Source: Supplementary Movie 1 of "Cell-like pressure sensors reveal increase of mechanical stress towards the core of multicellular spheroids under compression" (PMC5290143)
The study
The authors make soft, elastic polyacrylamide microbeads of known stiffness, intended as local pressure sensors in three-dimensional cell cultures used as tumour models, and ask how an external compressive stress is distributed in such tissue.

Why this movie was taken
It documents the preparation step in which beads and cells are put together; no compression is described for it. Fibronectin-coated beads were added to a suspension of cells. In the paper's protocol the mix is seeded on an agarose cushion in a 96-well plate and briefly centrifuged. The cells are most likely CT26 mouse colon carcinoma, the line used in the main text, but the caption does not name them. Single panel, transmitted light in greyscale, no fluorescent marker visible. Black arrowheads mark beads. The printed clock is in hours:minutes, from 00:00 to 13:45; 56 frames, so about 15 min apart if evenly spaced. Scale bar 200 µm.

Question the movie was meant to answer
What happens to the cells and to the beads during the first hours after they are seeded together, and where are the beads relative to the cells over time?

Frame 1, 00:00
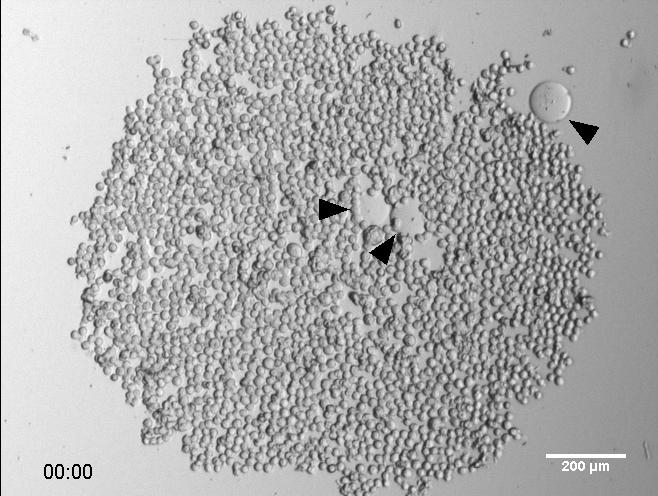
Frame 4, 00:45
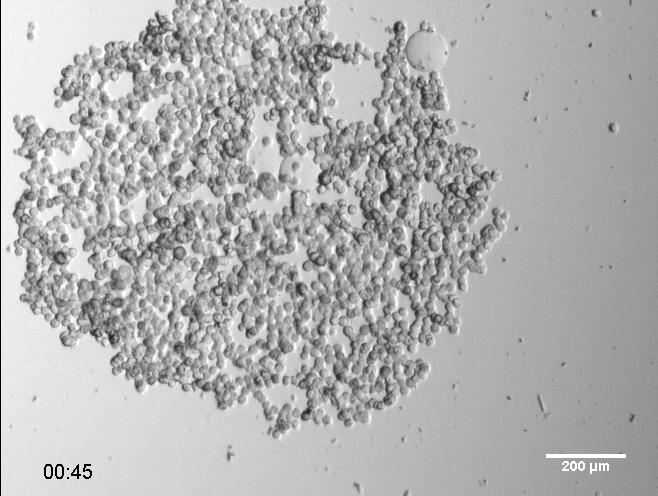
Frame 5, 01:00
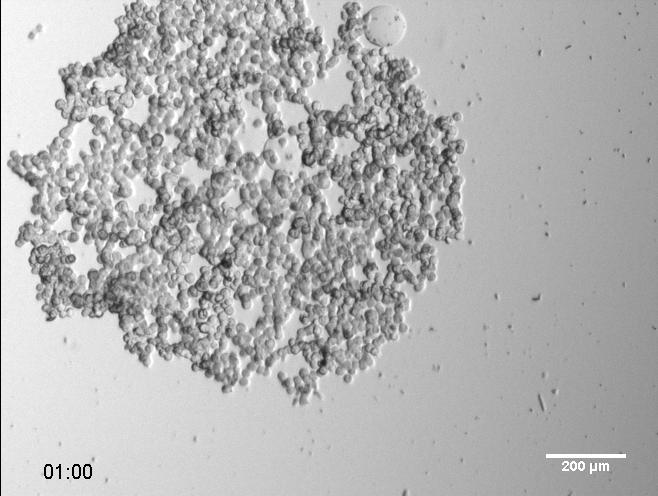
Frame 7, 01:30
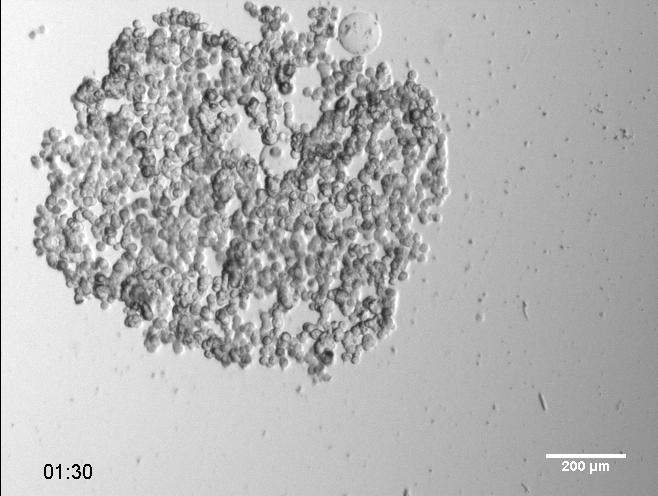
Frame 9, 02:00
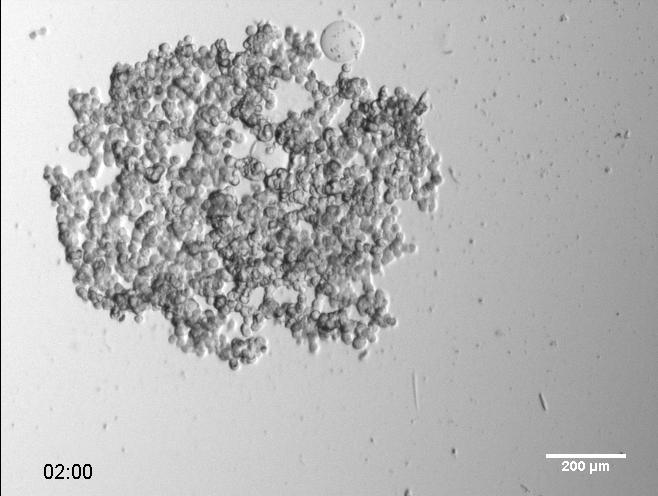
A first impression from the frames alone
The beads converge faster than the tissue around them shrinks. Seen and measured in the notes: the outer bead to central bead distance falls from about 460 to about 130 µm between 00:00 and 03:45, and to about 120 µm by 04:15. The sheet only narrows from about 1.3 to 0.76 mm by 03:45. The distance therefore drops to about 0.28 of its start and the tissue width to about 0.58. Early steps (01:30) match the shrinkage, but those at 02:30 and 03:15 (about 80 and 70 µm) exceed it, so transport is not passive scaling with the sheet. Inference: cells holding both beads may reel them together across the cell-poor region between them, or rigid inclusions may focus contraction and attract each other. It matters because clustered sensors would sample one spot and distort each other's stress field. There is only one bead pair, and the outer bead began outside the tissue, so a local tow or flow is not excluded.

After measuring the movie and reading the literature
Two beads approach faster than their tissue shrinks
In the only bead pair that could be followed, two gel beads in a clumping sheet of cells came together more than the sheet shrank, all of it within one hour in which a strand of cells between them shortened and edge cells then covered the outer bead; what pulled them is not known.

What is missing comes first. There is one bead pair in one movie, with no uncoated beads, no block of contractility, no depth and 15 min sampling, so no cause can be shown.

The movie shows a loose raft of cells contracting into a compact aggregate with gel beads in it. The first reader noted that the outer bead and the clearest central bead converge more than the raft narrows. That is correct for this pair (1 of 1): 458 to 121 µm, or 0.26 of the start, while tissue size falls to 0.54.

The timing matters. For 2 h 15 min the pair simply shrinks with the tissue, 0.72 against 0.70. All the clear excess falls in the next hour, when the distance drops from 331 to 149 µm; tissue motion predicts about 288 (276-300). Hand-placement error does not remove this. Yet in each single step 6-29% of tissue pairs converged as much; the run of four steps is what stands out, and it was picked afterwards.

Two things happen in that hour. In the first 15 min the outer bead is still bare and the strand of cells between the beads becomes shorter; the beads lose 81 µm where 10 is expected, both moving toward each other (41 and 34 µm beyond tissue motion). Then cells climb over the outer bead: texture covers its disc from 02:45 and reaches beyond its far side at 03:15. In the last two steps the extra motion is the outer bead's alone.

I had first explained the whole excess by engulfment. The bare first step contradicts that, and the cell-edge measurement I used depended on bead masking, so both are withdrawn. The most economical reading, an inference, is local rearrangement of a thin, gappy margin followed by uptake of the outer bead. Pulling by the strand remains possible, since the first step is nearly mutual, but cells near the beads did not converge equally in the few tracks available, and strand tracking is inconsistent. General attraction between beads is not supported.

The paper presents the movie as bead internalization and calls final positions random; I found no trajectories. Its measured beads had radius under 20 µm, against about 50 here. The nearest paper opened, PMC13248798, already shows adhesive, contractile cells gathering microgels. What is left is one timed example, of modest interest.

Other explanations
1. Cells of the shared strand pull the two beads together. For: strand joins them in frames 10-14 and shortens; near-mutual approach in the first step; central bead also 27 µm toward its partner in the second, when the outer adds 0. Against: later approach is one-sided; tracked points in the strand give inconsistent shortening (slopes 0.95, 0.73, 0.81, 1.00; 22-57 points); the same would be seen if the margin contracted with beads as passengers. About 25%.
2. Stiff inclusions attract through focused contraction. Against: no excess in the first 2 h 15 min, and it is one-sided later. About 3%, untested.
3. Engulfment of the outer bead alone. For: coverage rises in frames 12-14. Against: the 81 µm step precedes it. About 7%.
4. Uniform shrinkage: excluded for 02:15-03:15, sufficient before.
5. Projection from folding or one bead rising: no depth data; blur appears in frames 17-18, after most of the excess, so it may add a little.
6. Local flow on the outer bead: not tested. Stage drift cancels in distances.

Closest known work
Nearest: PMC13248798 (opened by keyword). Adherent cells glue gelatin microgels together, their adhesion and contractility translating and rotating microgels into aggregates, with tracked trajectories. Same: cells gather gel beads larger than themselves. Differs: fibroblasts and many microgels on a substrate cells crawl on. Left as new: only a timed example with one pair, in a raft on a cushion, where the approach exceeds measured tissue shrinkage.
PMC7385057 (opened by keyword): PEG particles of about 7 µm radius encased during spheroid formation, random positions, not all taken up; no tracking in the passages seen.
PMC7455028 (opened by keyword): inert beads on grown spheroids move inward with cell flow from growth and death; different driver and stage.
PMC6361217 (opened by keyword): aggregation and compaction by projected area; no beads in the passages seen.
PMC6329783 (opened by keyword): coated polyacrylamide sensors in compacting spheroids with a contractile shell; no bead convergence in the passages seen.
PMC10008632 (abstract only): contractility opens holes in smooth-muscle sheets that then cluster.

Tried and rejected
Engulfment as the whole explanation: rejected. Cell-edge position on the bead axis: rejected, because it depends on how the bead is masked. Stage-drift registration: one region included the scale bar, the other was unstable; discarded. First tissue mask filled a strip at the left edge; replaced. Second arrowed central bead: lost after about frame 6, so no second pair. Cell pairs with one near each bead, frames 10-14: median ratio 0.87, suggesting nearby tracked tissue did not converge like the beads, which goes against plain regional contraction; but only 16 tracks survive within 50 px of the outer bead. Over frames 10-14 the central bead departs from tissue motion by 49 µm, about the tissue median of 47, and the outer by 107, about the 90th percentile. Outlines in frames 19-24 not used.

